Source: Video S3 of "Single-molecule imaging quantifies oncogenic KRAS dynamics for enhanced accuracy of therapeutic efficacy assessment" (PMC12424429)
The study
The authors image single molecules of KRAS, its mutants and its signalling partners in living human colorectal cancer cells, before and after EGF and with targeted drugs, and measure how the molecules move at the plasma membrane.

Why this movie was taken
It covers SOS1, the exchange factor acting upstream of KRAS. SW48 cells express SOS1 fused to the fluorescent protein tdStayGold, were serum-starved for 1 h and then given 10 nM EGF. Total internal reflection microscopy at 37°C lights only a thin layer at the coverslip, so spots report tagged SOS1 at or near the basal plasma membrane. One greyscale panel, one channel, after a title card ("after EGF stimulation, real time replay"). Video rate, 33 ms per frame; the related figure uses 10-s movies of 300 frames, taken 3 min after EGF for SOS1, but the exact time for this file is not printed. Scale bar 5 µm.

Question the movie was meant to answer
After EGF, where do single SOS1 spots appear at the basal membrane, how long does each stay, and how does each move?

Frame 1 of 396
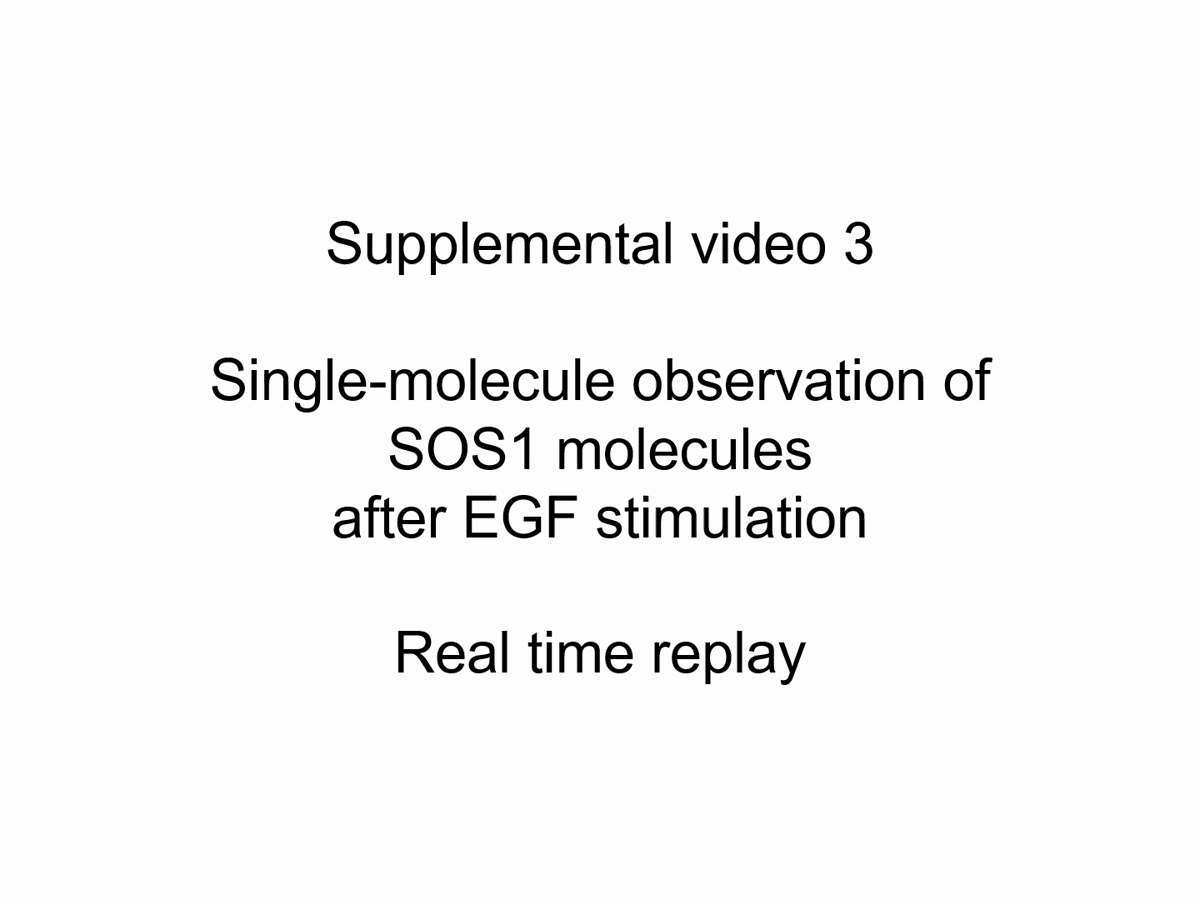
SOS1 is the exchange factor that links the EGF receptor to RAS. In the textbook pathway, EGF binding makes receptors pair and phosphorylate their own tails. The adaptor GRB2 docks on those phosphotyrosines, directly or through SHC, and brings along SOS1 held by its proline-rich tail. At the inner face of the plasma membrane, SOS1 pries GDP from KRAS so that GTP can replace it, starting the RAF-MEK-ERK cascade. Other work shows that SOS1 also grips the membrane through its lipid-binding domains and through RAS-GTP at an allosteric site, which can prolong its stay.

SOS1 is mostly cytosolic, so recruitment is the regulated step. Here a tdStayGold-tagged SOS1 that settles at the basal membrane of an SW48 cell should appear as a spot, while freely diffusing cytosolic copies move too fast to form one. Each spot's duration and path then report binding and its partners, although bleaching can also end a spot.

This frame is only the title card, so no cell or SOS1 is visible yet. It places the recording after EGF, so receptors have presumably already been engaged following starvation. With no pre-EGF view, this movie alone cannot show how much recruitment EGF added.

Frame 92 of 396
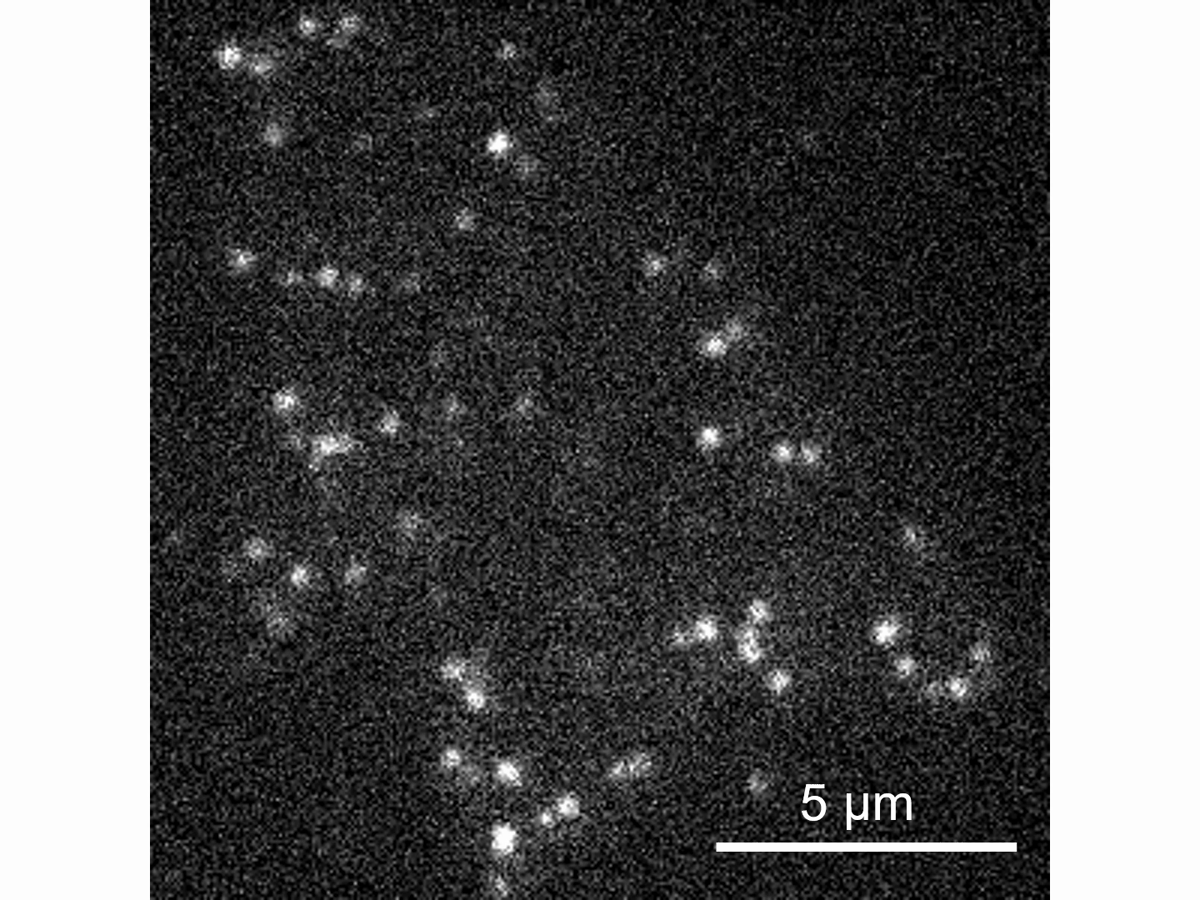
SOS1 is now at the basal membrane of the SW48 cell: roughly fifty separate spots stand out from a faint haze, probably unresolved cytosolic SOS1. Each spot is tagged SOS1 held near the inner membrane long enough to be imaged, as expected if GRB2 has docked it on phosphorylated EGF receptors, though lipid or RAS-GTP binding could also hold it.

The spots are unevenly spread. Several sit in pairs or short chains under about 1 µm apart, perhaps where activated receptors cluster, although chance neighbours are likely at this density. The emptiest region also has the weakest haze, so it probably lies beyond the cell's attached footprint rather than being membrane that excludes SOS1.

Compact, bright spots may be firmly held SOS1 or overlapping copies; faint, smeared ones may be SOS1 moving or binding for only part of the exposure. One copy of the tandem tag half-bleached would also look dim. This first view of the cell gives location only, not dwell time or movement.

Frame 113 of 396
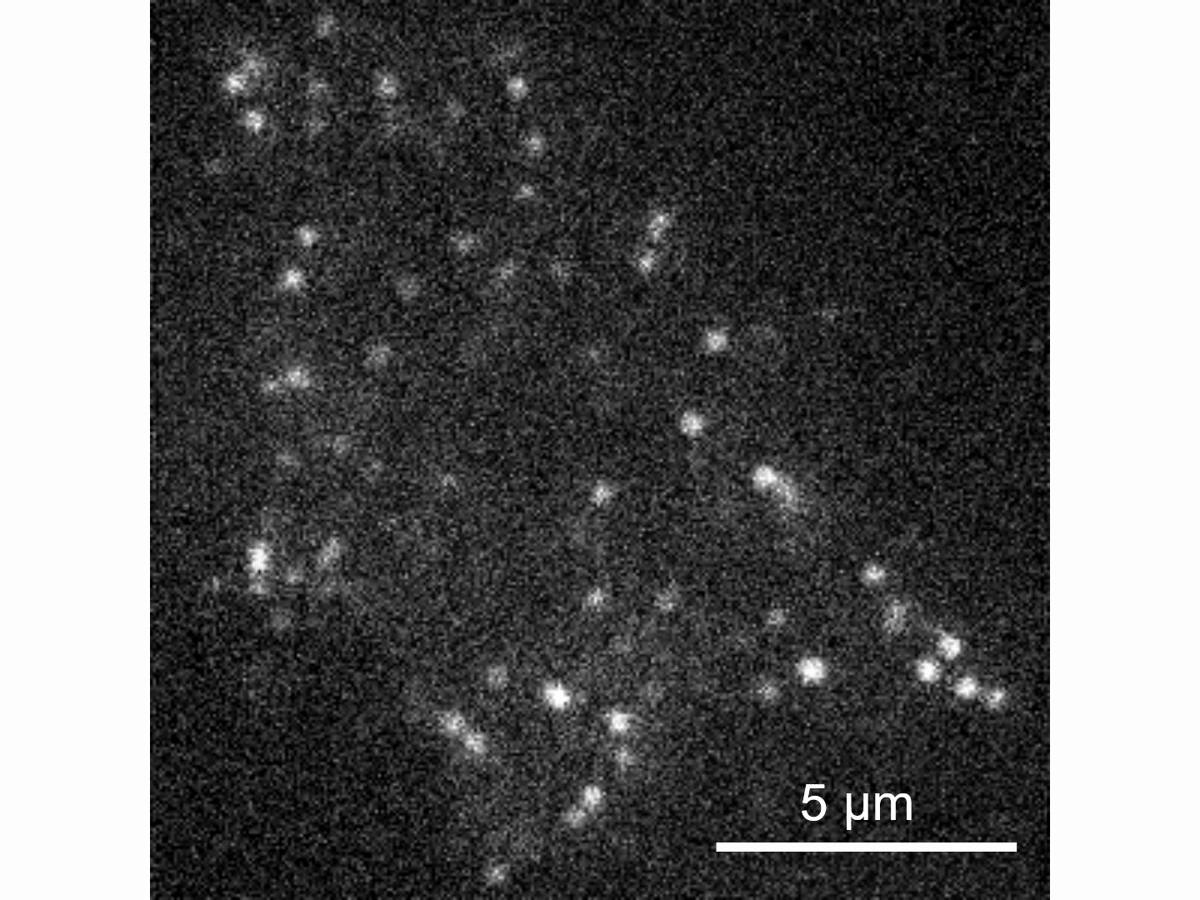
SOS1 is exchanging quickly at the membrane. In about 0.7 s some four fifths of the bright spots have been replaced, yet dozens remain, so new SOS1 appears about as fast as old spots are lost. Bleaching could explain losses but not replacements, which suggests brief binding of SOS1 from the cytosol, though lateral diffusion also reshuffles spots.

Stays differ. About a fifth of the starting spots last the whole interval, including one just inside the right flank that wanders only a few tenths of a micrometre, as if SOS1 were held on a slow partner, probably a receptor-GRB2 complex. A lone spot at the faint outer margin above the right lobe brightens, then is gone within about 0.4 s.

SOS1 favours the cell's flanks and lobes, while the centre holds fewer, fainter spots. Receptors may be more active at the rim, or the membrane there may simply lie closer to the glass. The lobes stay populated while their chains rearrange, which weakens my earlier suggestion of fixed receptor clusters.

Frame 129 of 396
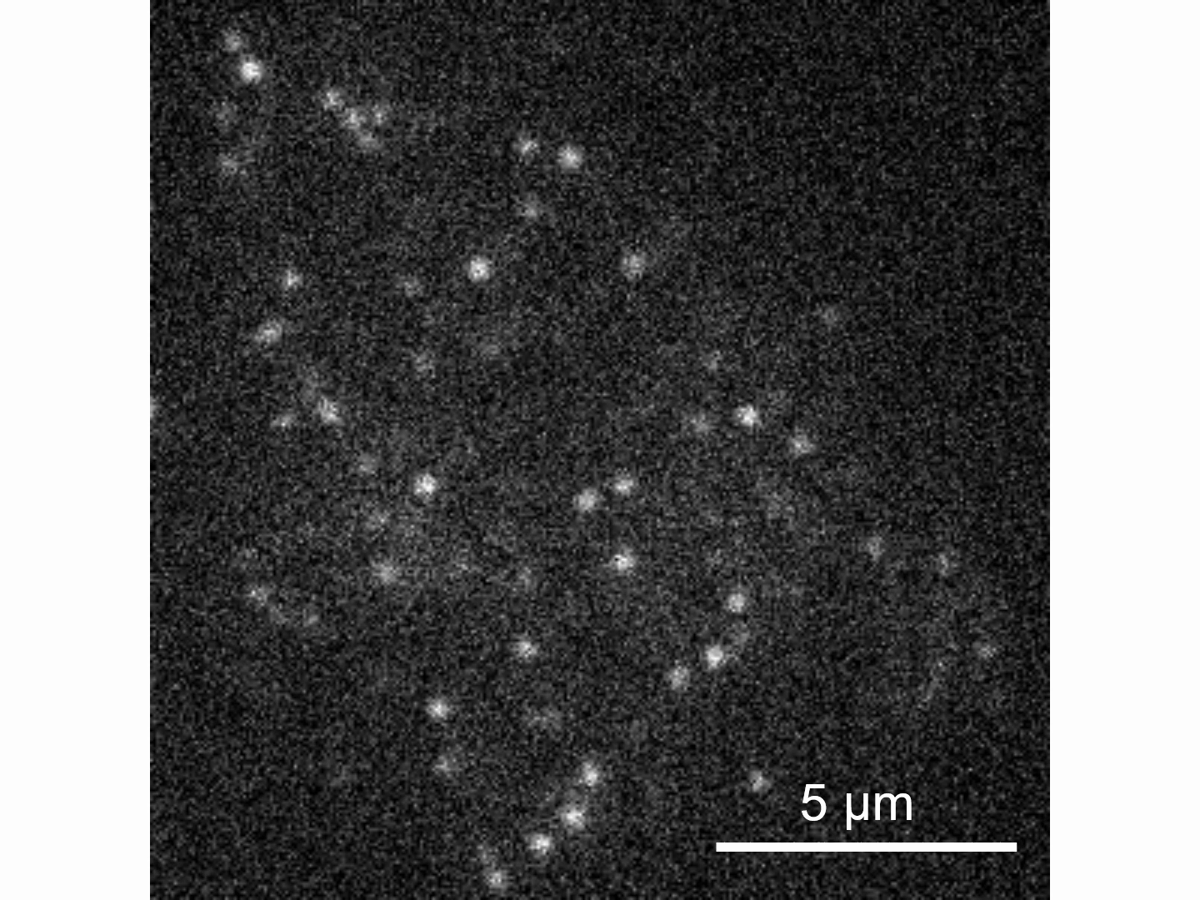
SOS1 is crowding briefly at one site while another empties. At the lower tip of the cell, the few SOS1 spots present brighten and merge within about 0.35 s into a patch outshining everything else, which separates into a short row of spots roughly 0.15 s later. Several SOS1 copies probably met there, perhaps on clustered active receptors. Such rapid dissolution argues against a stable signalling assembly, and chance overlap or membrane dipping toward the glass remain possible.

Meanwhile the right lobe loses nearly all its bright spots. SOS1 may have unbound or bleached faster than it was replaced, or the membrane lifted.

Some SOS1 stays put. In the centre, one spot appears to last the whole half second within about half a micrometre. Another, near the lower right, holds for about 0.4 s, then vanishes while still bright, which fits abrupt unbinding or bleaching. Long stays are therefore not restricted to the rim.

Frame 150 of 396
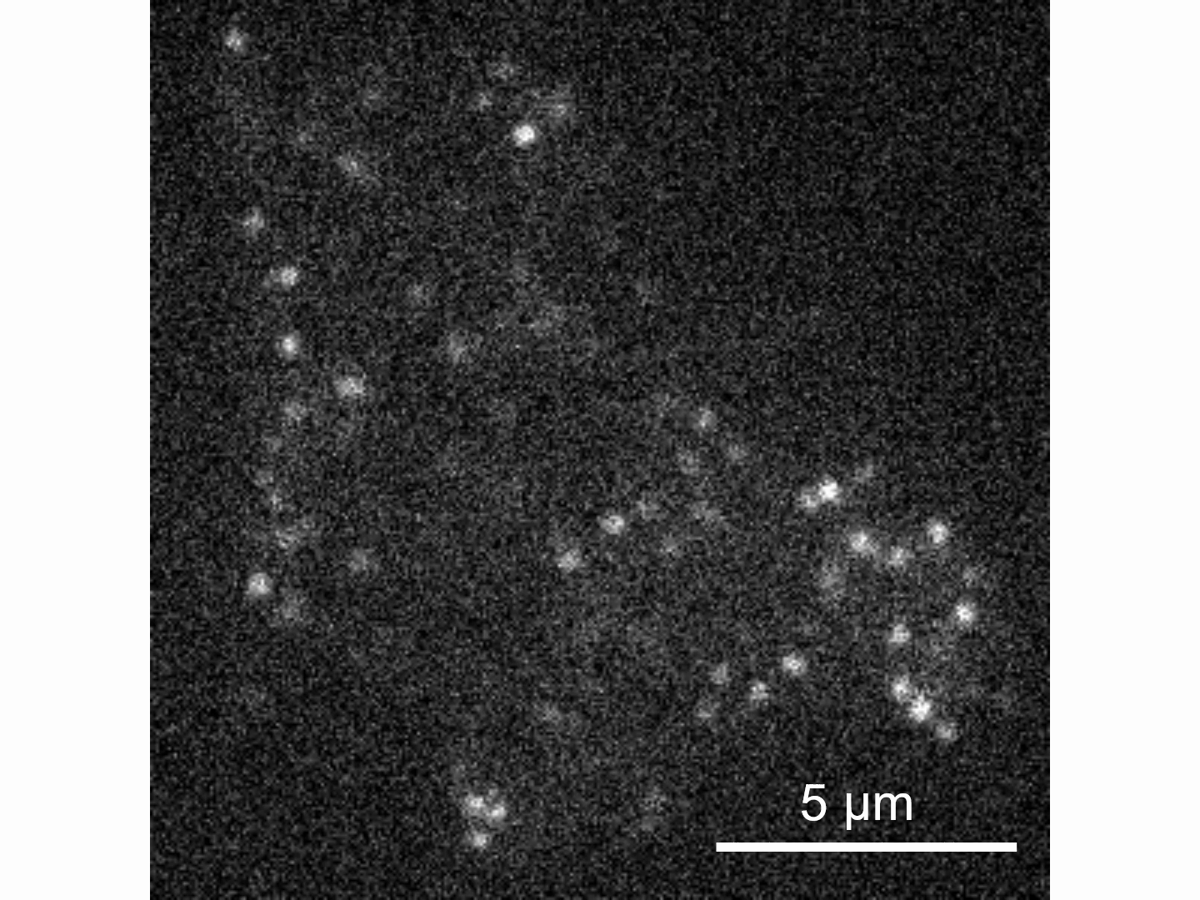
The cell's right lobe is regaining SOS1. About 0.7 s ago it held only a few faint spots. A bright patch came and went there within about 0.2 s, then spots built up, mostly over the last quarter second, to a dozen or so. Lateral supply from the centre looks unlikely, since crossing several micrometres that fast would outpace typical membrane diffusion. SOS1 probably bound there from the cytosol, perhaps on locally active receptors. Refilling means that binding capacity was not permanently lost, but the membrane settling back toward the glass could give the same result.

Meanwhile the upper and central membrane has thinned out, so recruitment shifts between regions rather than rising everywhere. One bright central spot, probably the long-lived one noted earlier, holds for at least another third of a second, then is lost to unbinding or bleaching.

On the left flank, three spots appear to stay nearly in place for the last 0.2 s, consistent with SOS1 on slow partners, though quick rebinding at one site would look similar.

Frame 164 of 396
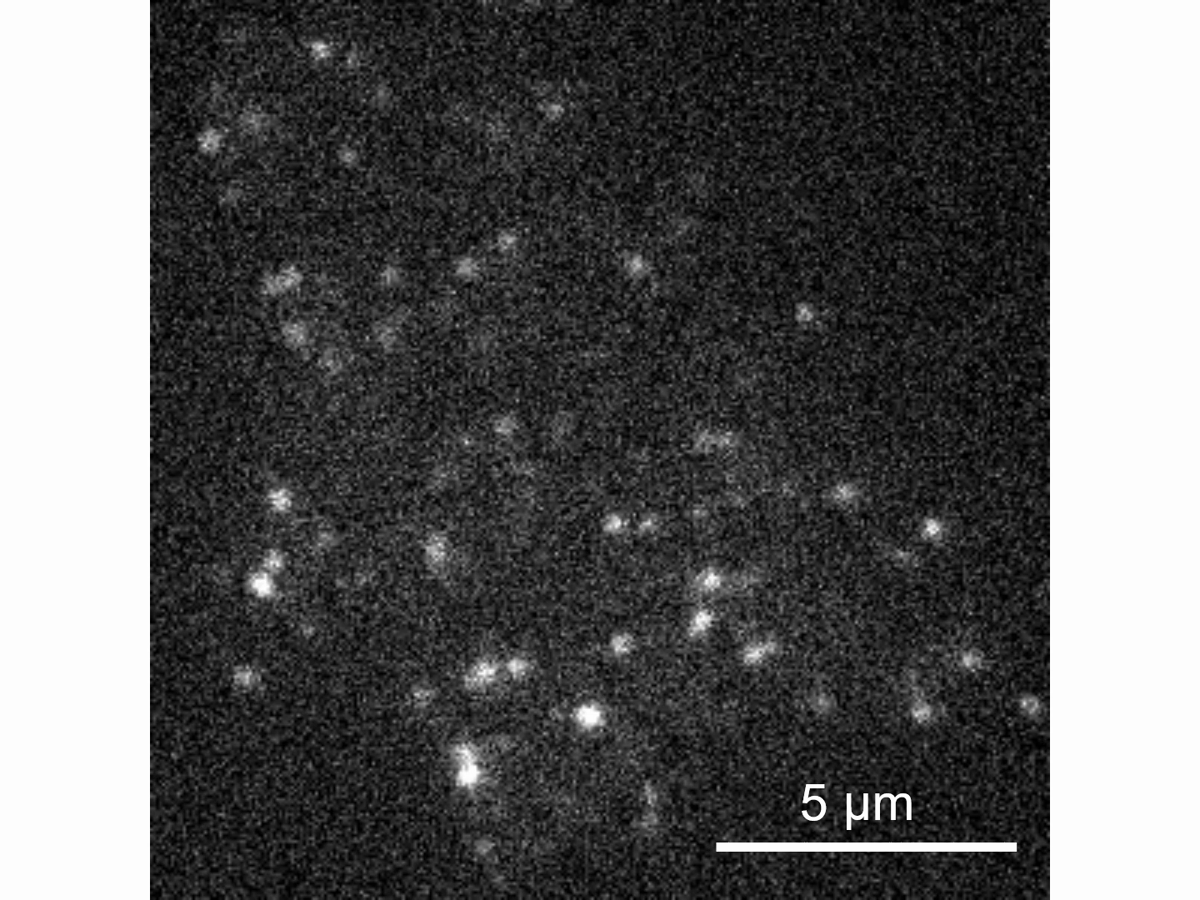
SOS1 is sorting into fast and slow binders on the same membrane. Over about 0.46 s most spots are replaced, but one on the lower left flank, probably among the stable ones noted earlier, stays within about 0.1 µm throughout. Another near the cell's centre does the same. Confinement that tight suggests SOS1 on a nearly immobile partner, perhaps an active receptor held in a cluster or clathrin-coated pit; in other studies EGF slows its receptor. Repeated rebinding at one site could look similar.

The right lobe loses most of its refilled SOS1 within roughly 0.3 s while the lower body gains spots. One lobe spot stays bright and fixed for about the last 0.3 s as its neighbours go, which weakens my idea that the whole lobe lifts off the glass and favours separate unbinding or bleaching.

Lower in the body, a bright spot seems to drift about half a micrometre in 0.3 s, as SOS1 might on a mobile receptor or RAS.

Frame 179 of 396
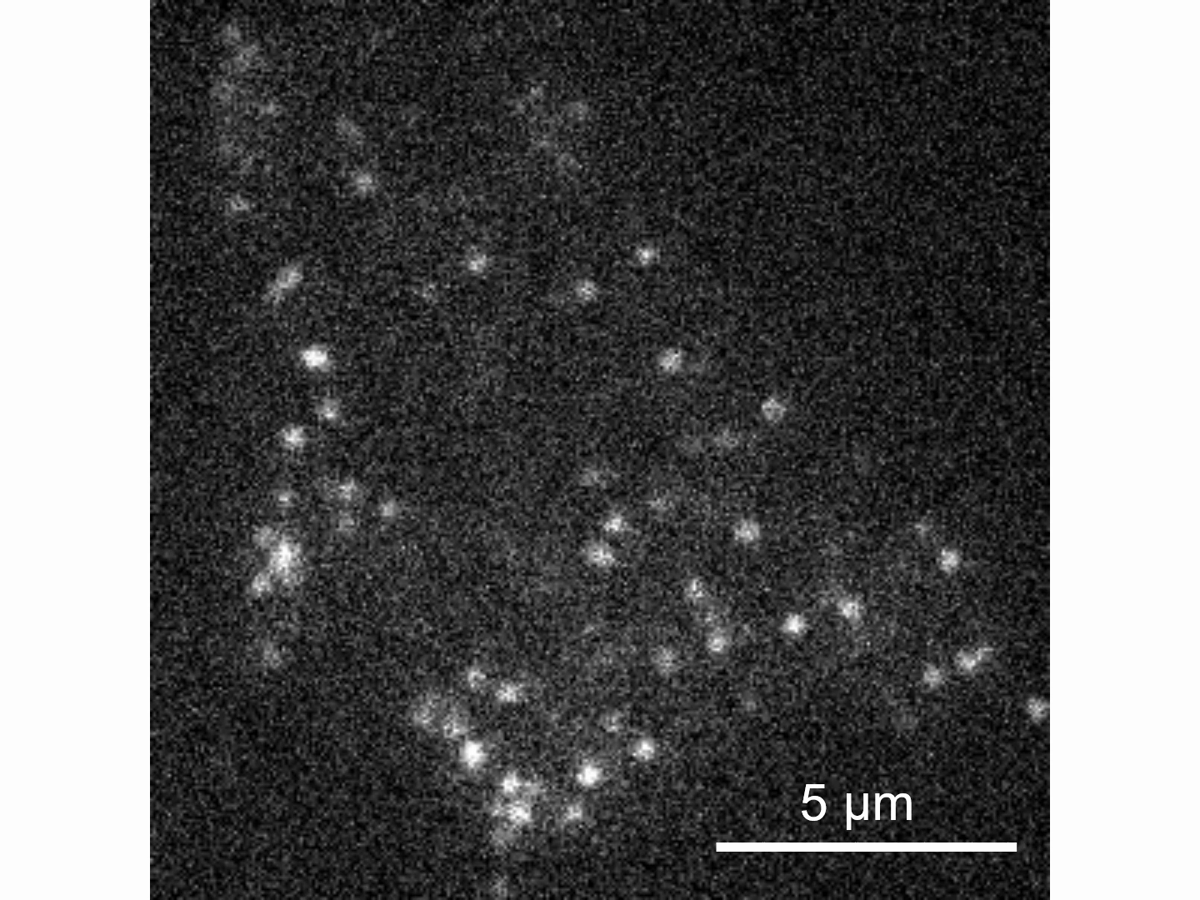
SOS1 is using some membrane sites steadily while most of its stays remain brief. On the lower left flank, the near-immobile spot noted earlier holds its place for another 0.4 s or so, then dims. A second spot about 0.4 µm away keeps its spacing too, flaring for about 0.1 s before it fades. A doublet higher on the same flank also stays put across this half second. Such paired sites suggest SOS1 anchored on separate slow receptor complexes, since the wider spacing exceeds a typical clathrin pit, though serial rebinding at fixed docks remains possible.

The bright SOS1 spot lower in the body, which had been drifting, now stays within about 0.2 µm for some 0.3 s, dims, and is gone from that site by about 0.4 s. Its partner may have been trapped; the dimming fits loss of one of several fluorophores, with bleaching or unbinding both possible.

Meanwhile SOS1 builds up at the lower tip and along the left flank. The right lobe gains a brief group and then thins again, so recruitment there continues in bursts.

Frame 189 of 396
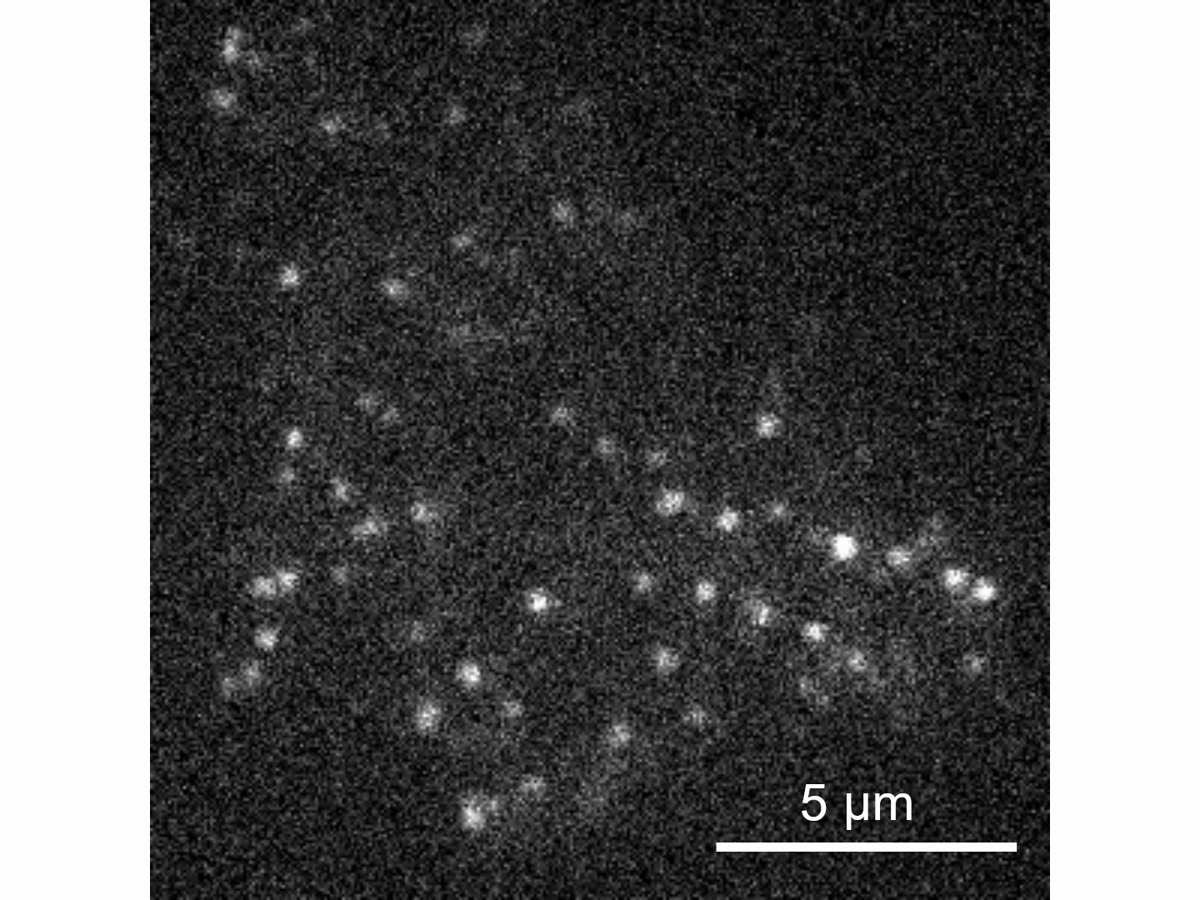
SOS1 is now leaving the lower tip one site at a time rather than as a block. Over about a third of a second the tip thins from roughly a dozen spots to about half as many, but several survivors keep their places, including one on its upper edge that stays within about 0.1 µm at the end of the interval. Selective loss fits separate unbinding or bleaching better than the whole tip lifting from the glass.

One bright SOS1 spot in the tip stays nearly fixed for about 0.27 s, then brightens and widens, probably as a second copy arrives beside it. It is gone within about 0.07 s, so the meeting was brief and gives no sign of a lasting assembly.

On the left flank, one member of the stationary doublet stays within about 0.1 µm throughout, extending its hold on a slow partner or its serial rebinding there. Meanwhile fresh SOS1 fills the membrane between the centre and right lobe, including one very bright spot, so the pattern again redistributes rather than declining overall.

